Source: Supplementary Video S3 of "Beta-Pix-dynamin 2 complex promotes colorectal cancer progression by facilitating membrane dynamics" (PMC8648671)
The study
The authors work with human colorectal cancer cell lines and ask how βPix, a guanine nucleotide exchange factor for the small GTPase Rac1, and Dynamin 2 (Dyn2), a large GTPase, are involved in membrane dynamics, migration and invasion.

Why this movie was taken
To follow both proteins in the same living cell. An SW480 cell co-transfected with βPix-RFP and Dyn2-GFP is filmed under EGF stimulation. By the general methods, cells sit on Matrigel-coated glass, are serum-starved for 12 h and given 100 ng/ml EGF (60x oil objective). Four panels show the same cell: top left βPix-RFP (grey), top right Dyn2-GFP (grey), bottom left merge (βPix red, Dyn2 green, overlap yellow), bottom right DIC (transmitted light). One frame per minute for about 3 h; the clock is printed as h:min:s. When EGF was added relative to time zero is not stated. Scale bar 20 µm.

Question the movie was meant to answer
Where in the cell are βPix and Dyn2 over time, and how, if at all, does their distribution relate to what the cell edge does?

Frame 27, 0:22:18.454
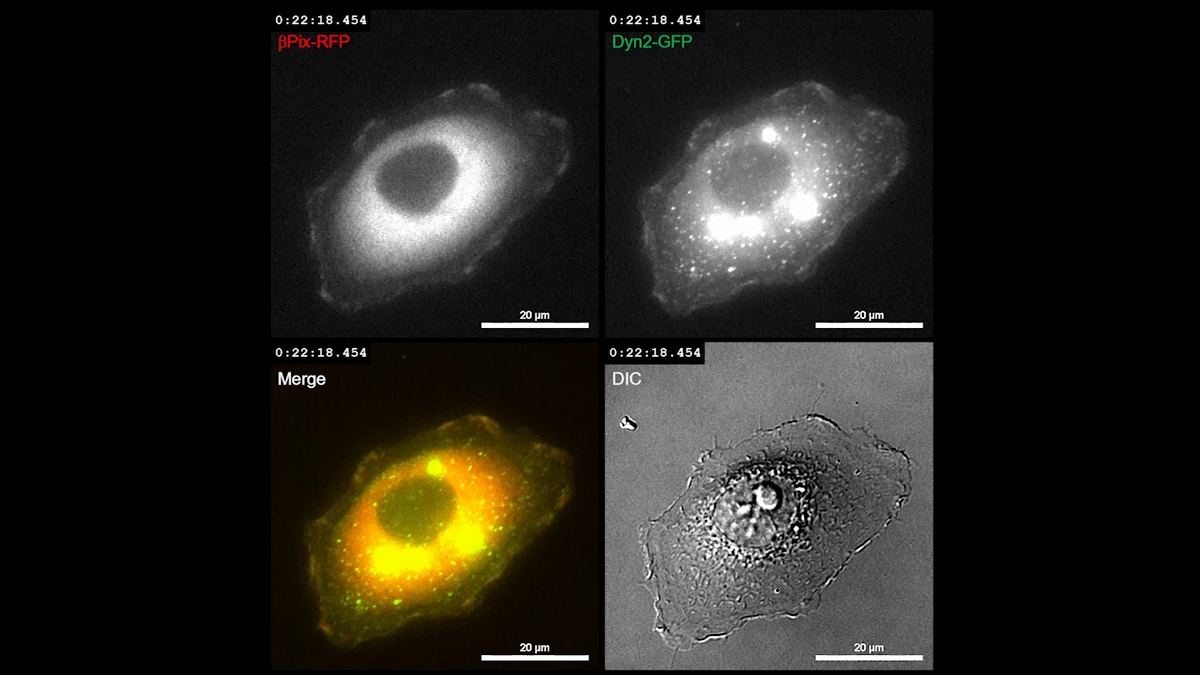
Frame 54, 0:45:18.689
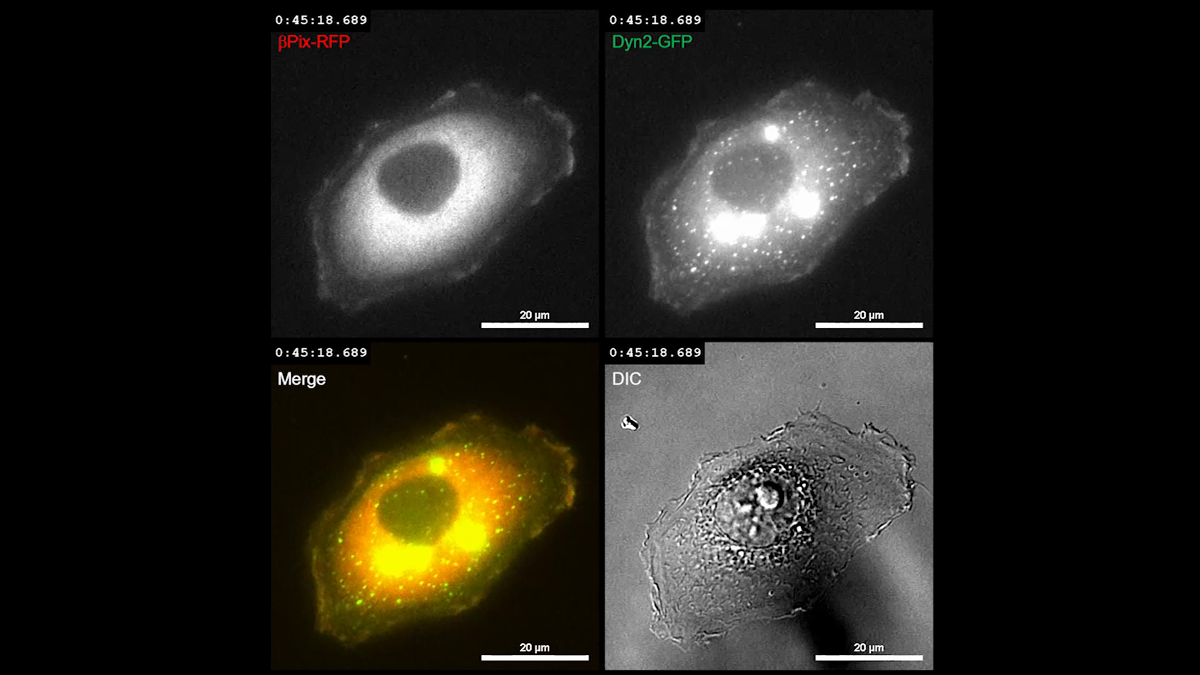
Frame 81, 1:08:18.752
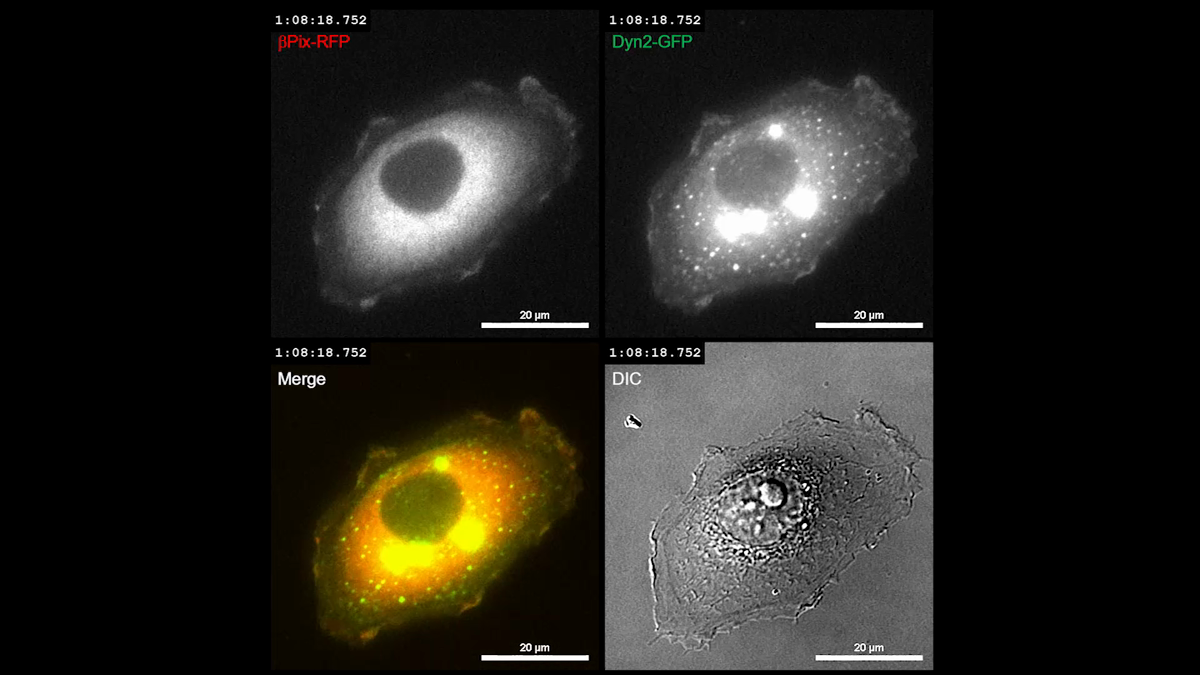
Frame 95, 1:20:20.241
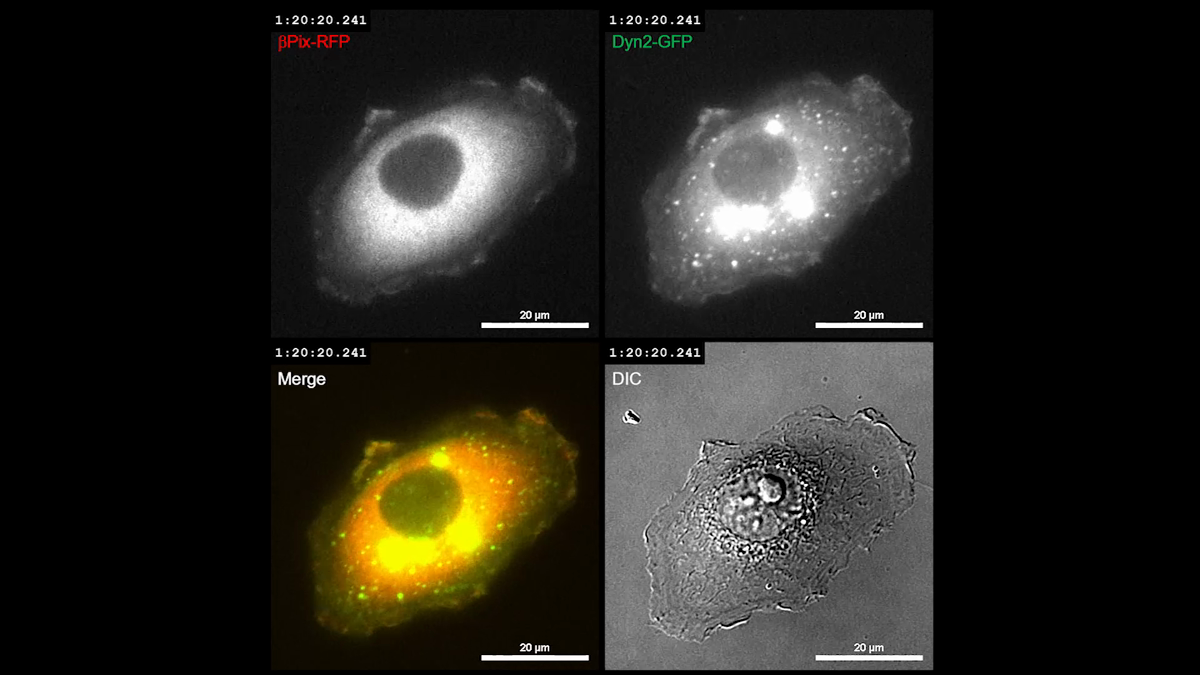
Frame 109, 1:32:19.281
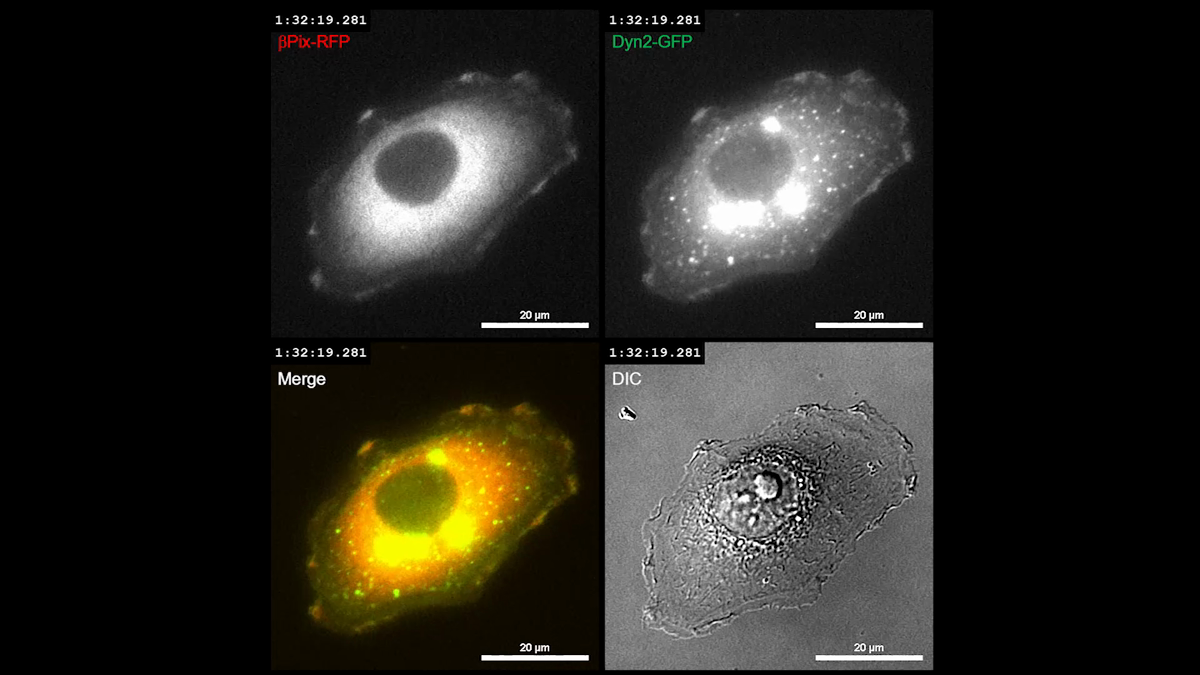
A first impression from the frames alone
Lasting lamella extension occurs with little βPix or Dyn2; the pair rises there only later, when a lobe folds. Seen: the shoulder fills by several micrometres from about 0:16 to 1:08 and stays filled, and most of the advancing edge is dim in both channels. Exceptions are the small tab and neighbouring tip corner. After about an hour the tab becomes a folded lobe and the strongest shared site. The largest durable gain in area is thus mostly separate from strong enrichment. Known: Rac1-driven extension and ruffling can be separated in other cells. Inference: this pair may serve ruffle turnover more than spreading, which is not what one expects if βPix marks every site of Rac1-driven protrusion. Thin lamella may simply hold too little protein to show.

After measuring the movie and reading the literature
Dented cell edge fills, first dim, then bright
In one stimulated colon cancer cell a dent in the edge fills by up to about 4.7 micrometres and stays filled, roughly half of it while two tagged proteins look faint and half while they brighten in a ruffling knob; the paper already plots this spot, and edge thickness may explain the brightness.

This rests on one cell, one shoulder and one knob, and the tests that would settle its meaning (a volume marker, a Rac1 sensor, depletion scored separately for flat advance and ruffling) cannot be run on these files. None of the four other movies shows both proteins.

The shoulder does fill and stays filled. After removing repeated frames and drift, it holds 42.8 of 54.8 square micrometres of lasting gain, and its tab sector moves out by about 4.7 um.

The statement about the proteins is half right. The upper-margin side, 6 of 35 shoulder rays, creeps out about 1.8 um with both proteins no brighter than at resting edges, although much of that comes late. The tab's first 1.5 um is also dim and is as fast as what follows. But a knob bright in both channels is already there at 34-49 min, and from 51 to 63 min the edge gains another 2 um while both proteins climb. So 'only later' is too strong. Whether most of the gain was separate from strong enrichment depends on the measure: 53-62% of lasting advance lies below the upper quartile of other edges by raw brightness, 45-49% by ratio to the inner lamella. Against shifted timing, βPix falls just below the chance range, which favours the first reader.

The proposed meaning, a role in ruffling rather than spreading, is not supported, though not excluded. Both proteins' brightness follows DIC texture (0.83 and 0.86), as expected if folded, thicker edges simply hold more protein. At equal texture the early shoulder is no dimmer than other edges, but it is slightly dimmer than the same shoulder later, and βPix is a little lower while advancing. βPix relative to Dyn2 rises on 8 of 8 lines, strongly on 2; thickness alone should not do that, but part of the rise occurs elsewhere too. The authors' knockdown kymographs show EGF-driven edge advance largely lost without Dyn2 (Supplementary Fig. S3f), which argues against a ruffle-only role but does not score flat and ruffling edges apart.

The source paper already displays the event: Figure 4a marks this tab and Figure 4b is a kymograph through it, with dim early advance, bright jump and lasting rim. The text mentions only enrichment with ruffling. The nearest outside papers opened show that spreading and ruffling are separable (PMC2925818) and that cells can spread without Rac (PMC3817791). What is left is an undiscussed detail of a published kymograph.

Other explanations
1. The pair serves ruffle turnover more than spreading (first reader), 17%. Needed tests cannot be run. For: dim advance in 6 of 35 shoulder rays and in the early tab step; βPix advance share just below the shift null; lower βPix residual when advancing. Against: the knob brightens during a 2 um lasting step; no deficit relative to other edges at matched texture; the authors' Supplementary Fig. S3f shows EGF-driven LifeAct advance largely lost after Dyn2 knockdown and not restored by βPix (representative kymographs, not scored for flat versus ruffling), and the text reports EGF lamellipodia suppressed after βPix knockdown.
2. Enrichment drives protrusion generally (close to the paper's view), 10%. For: bright tab step. Against: rho 0.06-0.17 over the perimeter and dim advance elsewhere.
3. Artefact of drift, repeated frames or exposure, 3%. Repeats and drift were removed and the gain remains; saturation affects the cell body.
4. Tagged, overexpressed pools miss endogenous protein or other Rac GEFs at the flat edge, 10%. Not testable here.

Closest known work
PMC8648671 (source, opened): nearest. Same cell, same spot, kymograph plotted; no separation of flat advance from ruffling and no volume control.
PMC2925818 (opened, passages): lamellipodium extension and membrane ruffling need different SNAREs in CHO cells; same separability, different proteins, tested by perturbation.
PMC3817791 (opened, passages): Rac-deficient fibroblasts lack lamellipodia and ruffles yet spread; other cells, no βPix or dynamin comparison seen in the passages read.
PMC6930425 (opened, passages): paxillin-GIT1-PIX and Rac activity at the leading edge; no flat-versus-ruffle comparison seen.
PMC8042924 (abstract only): photoactivated Rac1 gives lamellar ruffles.
Left as new: only the sector-by-sector reading of one published kymograph region. My searches found no live βPix/Dyn2 comparison of flat and ruffling edges.

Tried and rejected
DIC threshold edge: unstable on flat edges, used as a check only. Pixel-capture null: biased by the bright cell body; it favoured the first reader and is reported. Advance versus rim correlation: very weak. Circular-shift test: weak null, βPix just below its range. ESM 5 Dyn2-only edges: contours followed glow, rejected. βPix/Dyn2 ratio as volume control: not decisive, since it also drifts elsewhere. Corrected on re-checking: the bright step is not faster than the early dim step.

